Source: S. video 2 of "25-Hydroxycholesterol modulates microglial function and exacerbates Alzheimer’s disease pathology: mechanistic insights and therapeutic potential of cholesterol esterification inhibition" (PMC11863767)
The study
The authors examine 25HC, an oxidised cholesterol derivative, and test what it does to microglia, the immune cells of the brain, in mice and in culture. They also test Avasimibe (Ava), a drug that inhibits cholesterol esterification.

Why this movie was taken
It compares two treatments in living, anaesthetised 3-month-old CX3CR1-GFP/+ mice without the Alzheimer's transgenes. Left panel: 25HC alone (10 mg/kg, injected into the abdomen). Right panel: 25HC plus Avasimibe (15 mg/kg, by mouth). Microglia express GFP (green). The somatosensory cortex is imaged by two-photon microscopy (920 nm) through thinned skull, and full laser power on a spot 15 µm across makes a local lesion; its position is not marked in the frames. Stacks of 50 planes, 1 µm apart, were taken every minute for about an hour; the red clock runs from 0 to 59 min. Scale bars 30 µm.

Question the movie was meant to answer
How do microglia behave around a laser lesion over an hour, and does this differ between 25HC alone and 25HC with Avasimibe?

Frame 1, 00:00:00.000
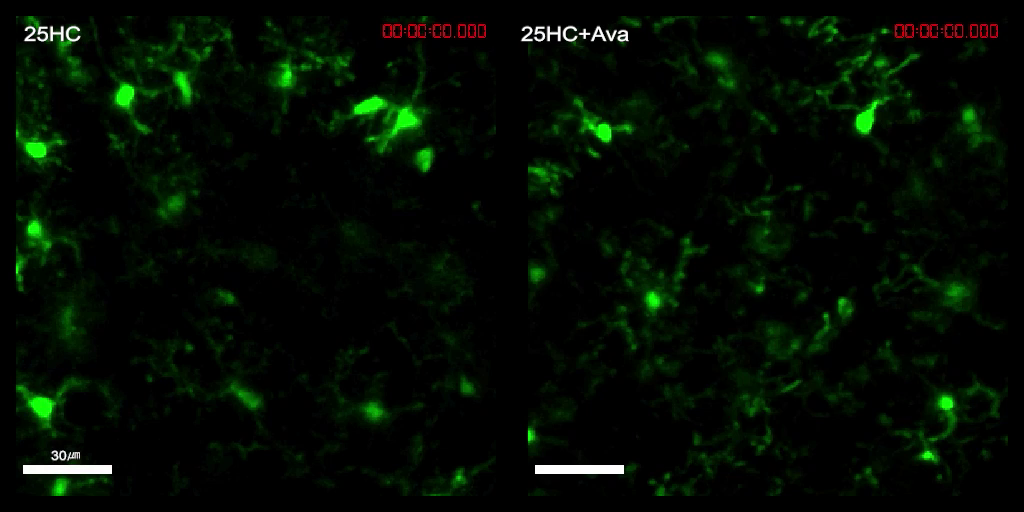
Microglia, the brain's resident immune cells, are at rest or only just meeting an injury here. GFP made from the CX3CR1 locus fills their cell bodies and fine branches. In healthy cortex, each cell's soma stays largely in place while its processes extend and retract, sampling its own territory. In other work, a laser lesion releases ATP, and its breakdown product ADP acts on microglial P2Y12 receptors, so nearby processes grow toward the damage and enclose it within tens of minutes, usually without the soma moving.

25HC stimulates ACAT, the enzyme that esterifies cholesterol, and so can draw accessible cholesterol out of the plasma membrane; Avasimibe blocks ACAT. The comparison therefore asks whether 25HC alters this response and whether esterification is involved.

In both cortices the somata are spaced apart, except for a tight group in the 25HC animal, and branches run in many directions with no ring or common target. Some processes curve around dark, rounded spaces, probably neuronal bodies or small vessels. With 25HC alone the central tissue holds few bright branches; with Avasimibe, branches are more evident there. This starting difference could reflect depth, local cell spacing or GFP level, so it is not yet a drug effect.

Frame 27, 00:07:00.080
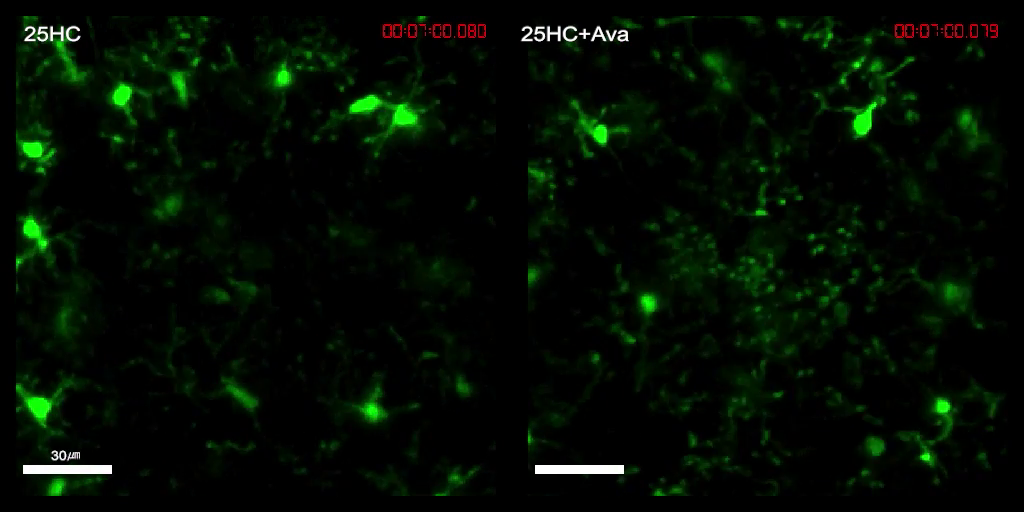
With Avasimibe, microglia have begun to answer the injury: they are remodelling their processes while their somata stay put. From about 2 to 4 min, branches of the cell beside the central tissue and of its neighbours give way to many small, rounded endings, and by 7 min these crowd the centre. In other work, microglial processes reacting to ATP/ADP develop bulbous tips as they advance, probably through P2Y12 signalling and local actin remodelling, so these are likely leading tips converging on a shared source. Beading of damaged branches is an alternative, but the endings accumulate in the centre, which favours recruitment. They do not yet form a closed ring.

With 25HC alone, the somata also hold position, but a few processes are already closing on a target. A faint disc about 10 µm across in the central tissue probably marks the lesion. A bulb-tipped process approaches it from below, from about 19 to 11 µm from its middle between 2 and 7 min, near 1.5 µm/min, while hazier endings gather above. Far fewer endings take part than with Avasimibe, which could reflect weaker recruitment or fewer nearby branches at the start. A small body beside the tight group shifts about 9 µm in one minute while its neighbours stay still and is gone by 2 min, so it is probably a mobile CX3CR1-positive cell.

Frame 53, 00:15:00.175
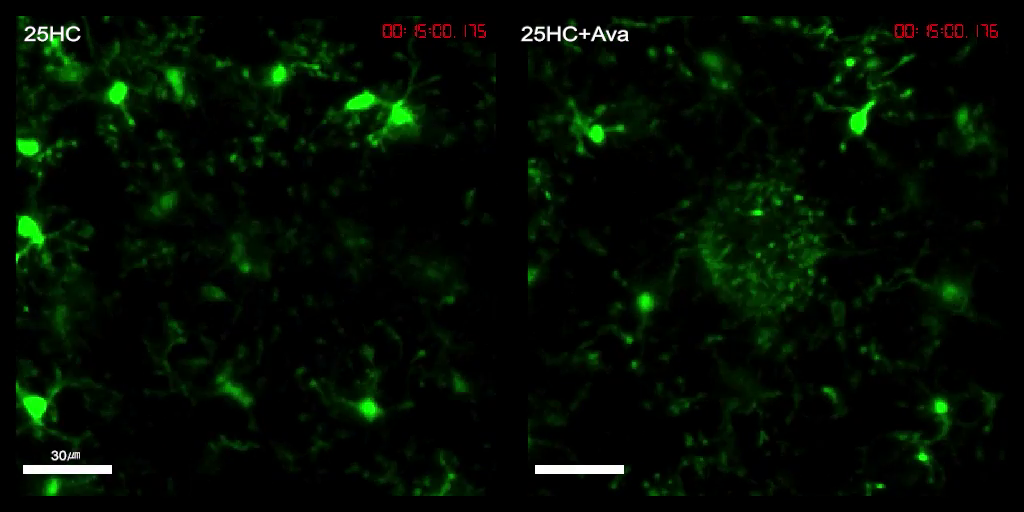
With Avasimibe, microglial processes now close in on the injury from all sides. Endings scattered over roughly 60–70 µm at 7 min form a loose rounded cluster about 50 µm across by 10–11 min, which tightens to about 42 µm by 15 min while the tissue just outside empties. The edge advances at about 1 µm/min, close to the 0.8 µm/min of fine processes near a cortical laser lesion in the same reporter mice (PMC13476746). Thin processes now link nearby somata to the cluster, and the somata stay put. This weakens the beading explanation, since fragments would not converge together. The steady shared inward movement fits a sustained ATP/ADP gradient, probably read through P2Y12. The cluster is still wider than the 15 µm laser spot, so enclosure is incomplete.

With 25HC alone, the first few processes reach the lesion. The bulb from below meets the edge of the faint disc at about 10–12 min, a strand from above joins it along one flank, and by 15 min they form a crescent around more than half of the rim. Elsewhere, small endings multiply on the central side of the upper cells from about 12 min, but they form no shared front. These microglia can therefore sense the lesion and extend at an ordinary pace, yet few processes take part.

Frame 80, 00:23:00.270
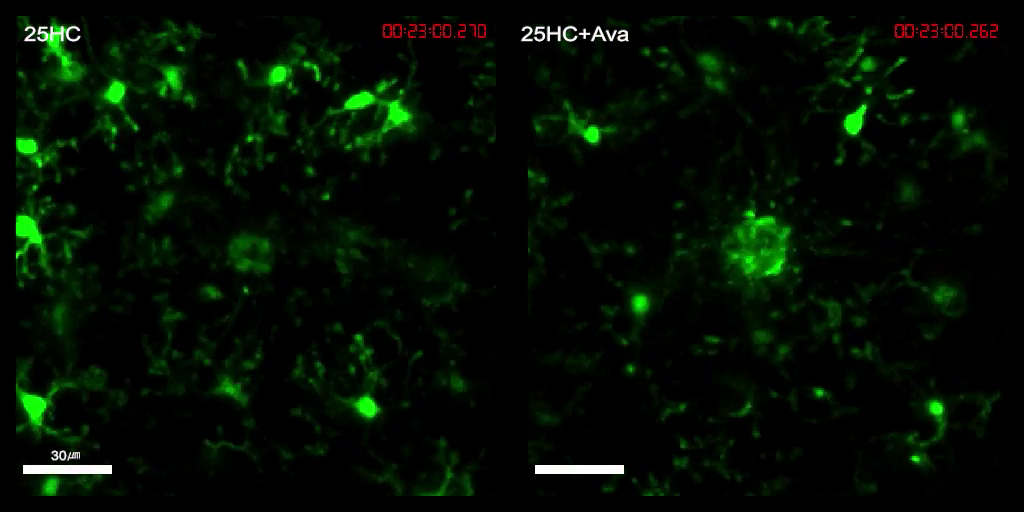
With Avasimibe, microglial processes have nearly enclosed the injury. Their shared front keeps contracting, from about 42 µm across at 15 min to 31 µm at 19 min and 20–23 µm at 23 min, so each side still advances at just over 1 µm/min. Separate endings pack into a bright, lumpy shell, with the sharpest brightening after 21 min. GFP-filled tips are probably crowding and overlapping at the damage border, where in other work they form a barrier around injured tissue. The somata remain outside, so processes alone build the shell.

With 25HC alone, the few processes at the lesion spread around it and close a thin, hollow shell. The crescent grows until, by about 20–21 min, it surrounds the whole rim at about 14 µm across, near the size of the laser spot, with the centre about half as bright. Its gradual growth from the side of first contact, with a stalk still attached below, points to wrapping processes rather than lesion autofluorescence. Most microglia have not joined: bulb-tipped branches appear on the central side of the tight group, the lateral cells and the lower right cell but stay far away. The lower right soma itself has brightened since the start, so part of that branch gain may be a small depth shift. The deficit looks like scarce recruitment more than lost direction sensing.

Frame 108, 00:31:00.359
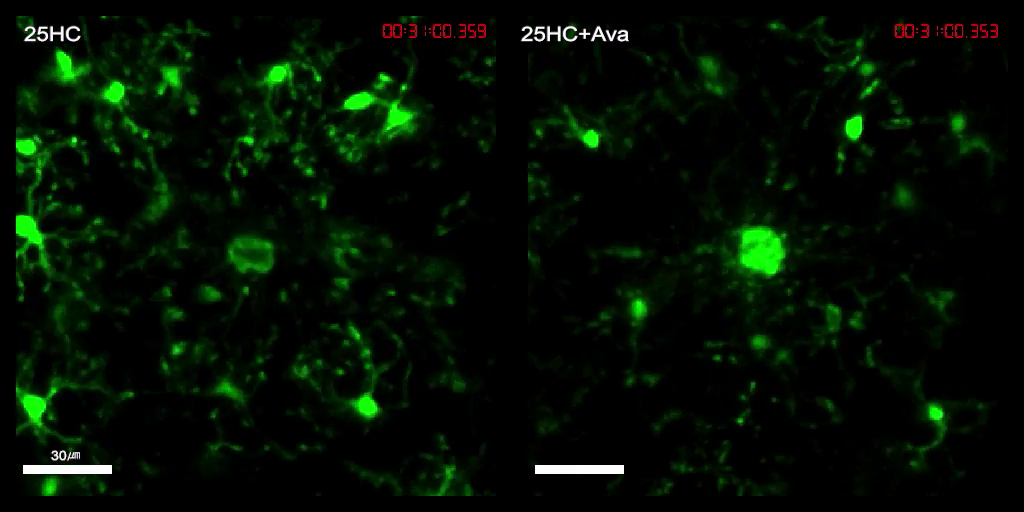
With Avasimibe, microglial processes appear to finish enclosing the injury and then hold their position. Their front tightens from 20–23 µm across at 23 min to 15–18 µm by 25–27 min, then stops near the diameter of the laser spot, probably because the tips have reached damaged tissue and one another. The lumpy shell fills into an almost continuous bright mass by 27–28 min, then changes little through 31 min. Tips are probably packing over the lesion surface, although some may be entering debris; the images do not establish phagocytosis. The surrounding somata still have not migrated in.

With 25HC alone, the thin process shell thickens while most microglia stay out of reach. Its rim brightens by roughly half between 23 and 31 min without changing its width of about 14–15 µm, and the stalks running in from below persist, so the few attached processes are probably spreading or being joined by others on the same route. The centre remains about half as bright as the rim. The left-hand cells and the lower right cell show longer or clearer branches, but a sparse zone several micrometres wide still separates the shell from other tips. The lesion is thus ringed at about the same time as with Avasimibe, but by far less process material; impaired recruitment and a weaker lesion signal both remain possible.

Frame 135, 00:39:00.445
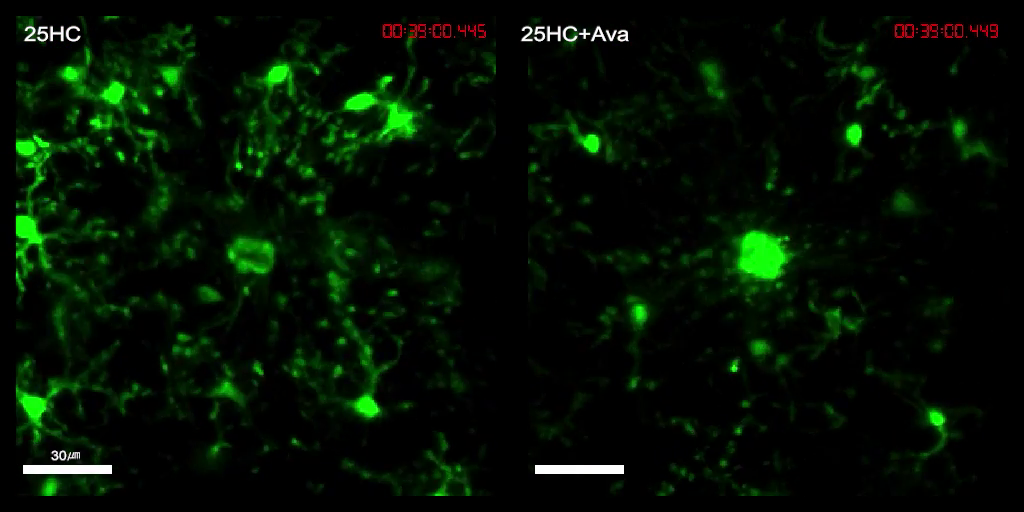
With 25HC alone, more distant microglia now send a late, patchy second wave of processes toward the ringed lesion. The upper central cell spreads several roughly parallel, bulb-tipped branches inward, the left-hand cell lengthens its central branches, and processes become clearer from the lower right cell up past the shell's flank. Many of these tips gather about 10–12 µm outside the rim and do not close that gap. The shell itself keeps brightening but holds its width of about 15 µm, so the processes already attached still account for most of it. These cells can build and aim processes, so recruitment or final advance is the weak step; the ATP/ADP signal may be fading, or the first shell may already be screening the lesion.

With Avasimibe, the processes hold their enclosure. The mass stays about 16 µm wide while its gaps fill further, probably by tighter tip packing, and the somata remain outside. A few surrounding cells show clearer branches away from the lesion, perhaps resumed surveillance, but slight tissue drift could also reveal them.

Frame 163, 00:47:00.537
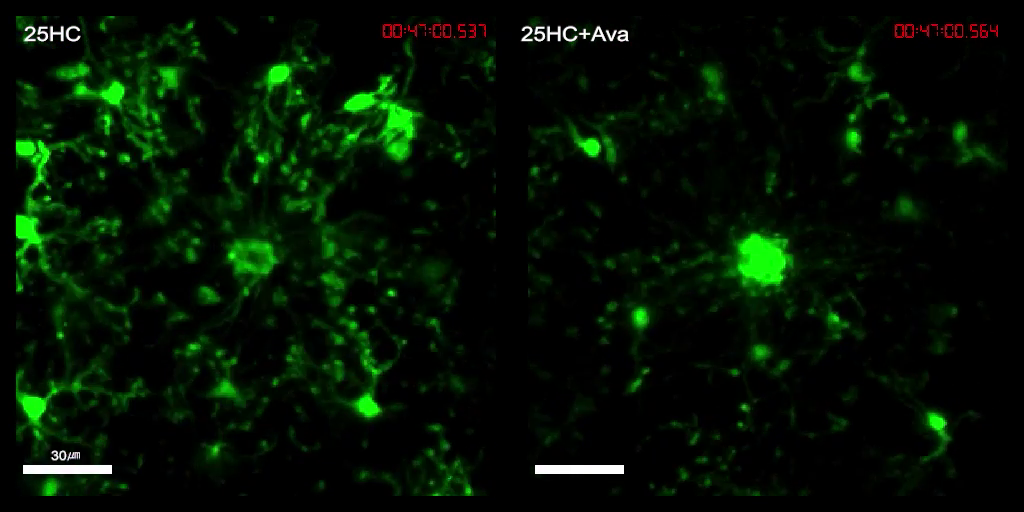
With 25HC alone, additional microglial processes begin to join the shell around the lesion. From about 43–44 min, faint, nearly straight strands cross the gap between the upper cell's bulb-tipped branches and the rim, adding to the stalks already attached from below. By 47 min the rim is brighter and lumpier, which fits extra tips anchoring on it, but its centre is still only about half as bright, so the hollow has not filled. Signal in the gap has risen by more than half since 39 min, yet most bulbs still sit outside. Directed extension works, but reinforcement is sparse and late. A rounded body near the tight group moves about 9 µm between 46 and 47 min while its neighbours stay still, so a mobile cell is likelier than a change of focus.

With Avasimibe, processes keep their compact enclosure, about 16–18 µm wide. Small bulbs fringe it and fine strands radiate outward, suggesting tip turnover or late arrivals at an occupied surface. One distant soma shrinks and dims, perhaps leaving the imaged depth, without approaching the lesion.

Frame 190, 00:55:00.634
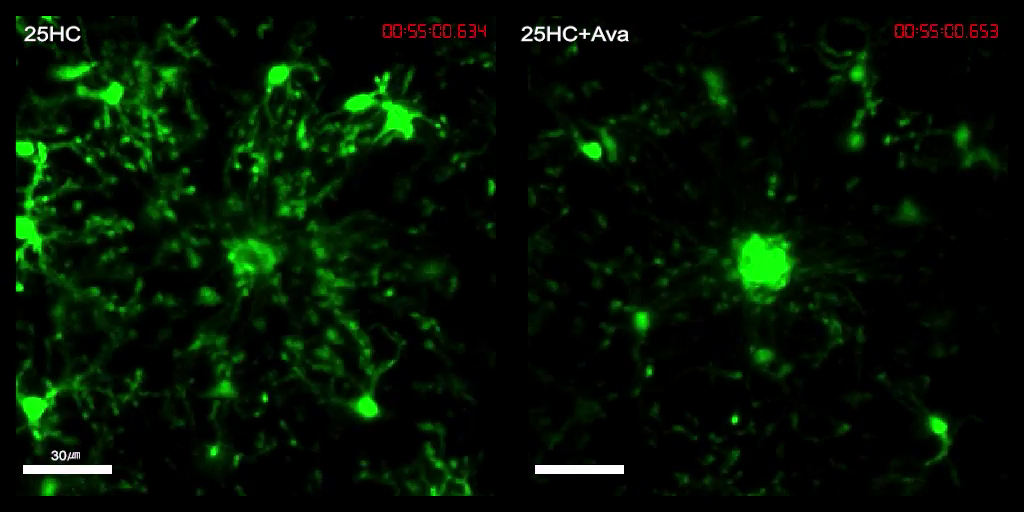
With 25HC alone, microglia keep reinforcing a shell that is still thin and hollow. Processes now aim at it from several directions: the strands below and above persist, and a loose fan of branches on the flank facing the lower right cell points inward. Small bright knots gather on the border, which is uneven by 55 min, so more tips have probably arrived and anchored. The shell keeps its width of about 15 µm; its centre has begun to fill but remains dimmer than the rim, and most bulbs remain outside. This supports intact direction sensing with sparse or late recruitment, though a weaker lesion signal could look similar.

The rounded body beside the tight group is gone by 48 min and returns faintly near 52 min, while the adjoining cells keep their place and brightness. That pattern fits a mobile cell moving in and out of the imaged volume better than a shift of the whole tissue.

With Avasimibe, processes hold their enclosure. The mass is about 17–19 µm wide, with a dimmer, lumpy lower rim where late tips have probably joined; the somata still stay outside.

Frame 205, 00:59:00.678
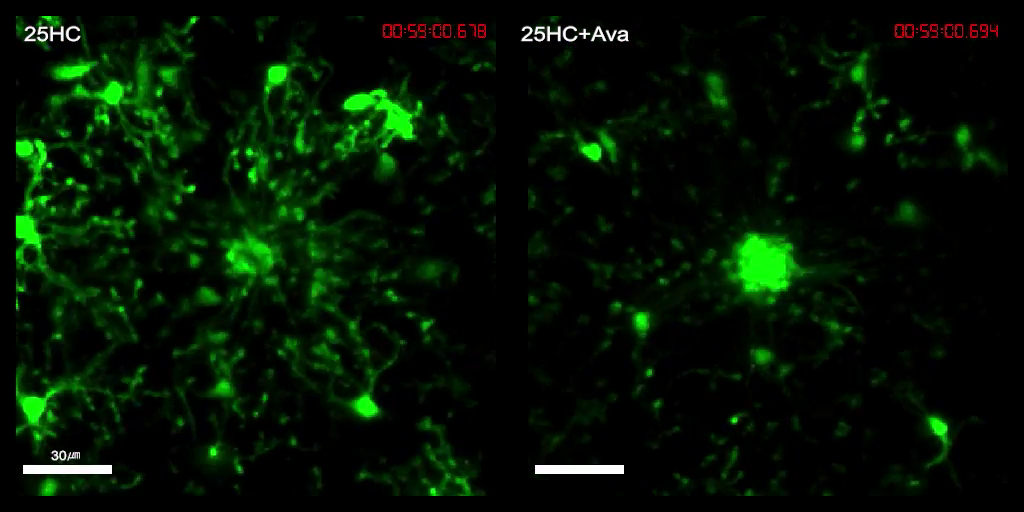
With 25HC alone, microglia end the hour still adding processes to a shell that closed early but stayed thin. Fine strands and short spikes radiate from it and bulb-tipped branches point inward from several cells. Between 55 and 59 min the zone just outside the rim becomes more populated, but the main band of bulbs stays about 10 µm beyond it. The shell is still about 15–16 µm wide with a dimmer centre. A rounded body emerges just below the tight group at 58–59 min while that group stays in place, so it is probably a mobile cell.

With Avasimibe, processes keep a dense enclosure about 17–20 µm wide, its lower fringe now less distinct, and the nearby somata have not migrated in. A complete ring of processes took about 20 min with 25HC alone, and the Avasimibe front finished closing at about 25 min. The contrast is therefore in how many processes converge together and how densely they pack, not in when the lesion is first surrounded.

This could fit 25HC limiting recruitment through ACAT-driven loss of accessible membrane cholesterol, perhaps by weakening P2Y12 signalling, but it gives no sign of slowed extension. With one lesion per treatment and no untreated or Avasimibe-only panel, lesion strength and starting cell layout remain alternatives.

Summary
Microglia survey cortex with motile processes while their somata stay in place. In other work, ATP/ADP from a laser lesion draws these processes inward, largely through P2Y12, to wall off the damage. With 25HC plus Avasimibe, small rounded endings crowded the centre by 7 min. They formed a shared front about 42 µm across at 15 min and 20–23 µm at 23 min, each side advancing at about 1–1.4 µm/min. By 25–27 min they had packed into a dense mass about 16 µm wide, which persisted and widened to 17–20 µm by 59 min.

With 25HC alone, a few processes reached the lesion first, at about 10–12 min, at a similar speed. They wrapped it as a crescent and closed a thin, hollow shell about 14 µm wide by 20–21 min. The shell brightened but stayed hollow. Other cells sent bulb-tipped branches inward mainly after 30 min; some reached the shell from about 43 min, and many tips still sat about 10 µm outside it at 59 min. Nearby somata did not migrate to either lesion, so processes made both responses.

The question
Microglia surrounded both lesions within about 20–25 min, but with Avasimibe many more processes converged together and packed densely. The 15 min frames show a broad converging front against a crescent made by a few processes; the 31 min frames show a packed mass against a hollow shell; the 59 min frames show dense enclosure against late, sparse reinforcement. The difference is in the scale and coordination of recruitment, not in earlier arrival or faster extension.

The movie only partly answers whether the drug causes it. Each treatment has one lesion, starting cell layouts differ, lesion strength is unknown, display brightness may not be matched, and there is no vehicle or Avasimibe-only panel. A companion movie from the same study adds a vehicle lesion, capped by processes at about 12–15 min, and a second 25HC lesion, ringed at about 21–27 min. Arrival time therefore varies between lesions even with 25HC alone. The cholesterol mechanism is not visible here.

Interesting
1. With 25HC alone, a few processes arrived early at ordinary speed, while many bulb-tipped, inward-pointing branches stayed outside (39–59 min). Direction sensing and extension may be separable from the number of processes recruited. Confidence is moderate; a weak or fading signal could look similar. A steady ATP or ADP source from a pipette, with tip tracking and a P2Y12 blocker, would separate these.

2. With Avasimibe, the front kept nearly the same speed from about 50 µm across to closure, and the first 25HC processes moved about as fast. Extension machinery, more than gradient steepness, may set the pace. Confidence is low to moderate, as widths are estimates. Varying lesion size and imaging an extracellular ATP sensor alongside GFP would test it.

3. With 25HC alone, the second wave gathered outside a shell that had already closed. An early thin shell may screen the lesion's signal and discourage later tips, whatever the drug. Confidence is low. Clearing the first tips with a second laser pulse, with sham pulses elsewhere, would show whether the waiting tips then advance.

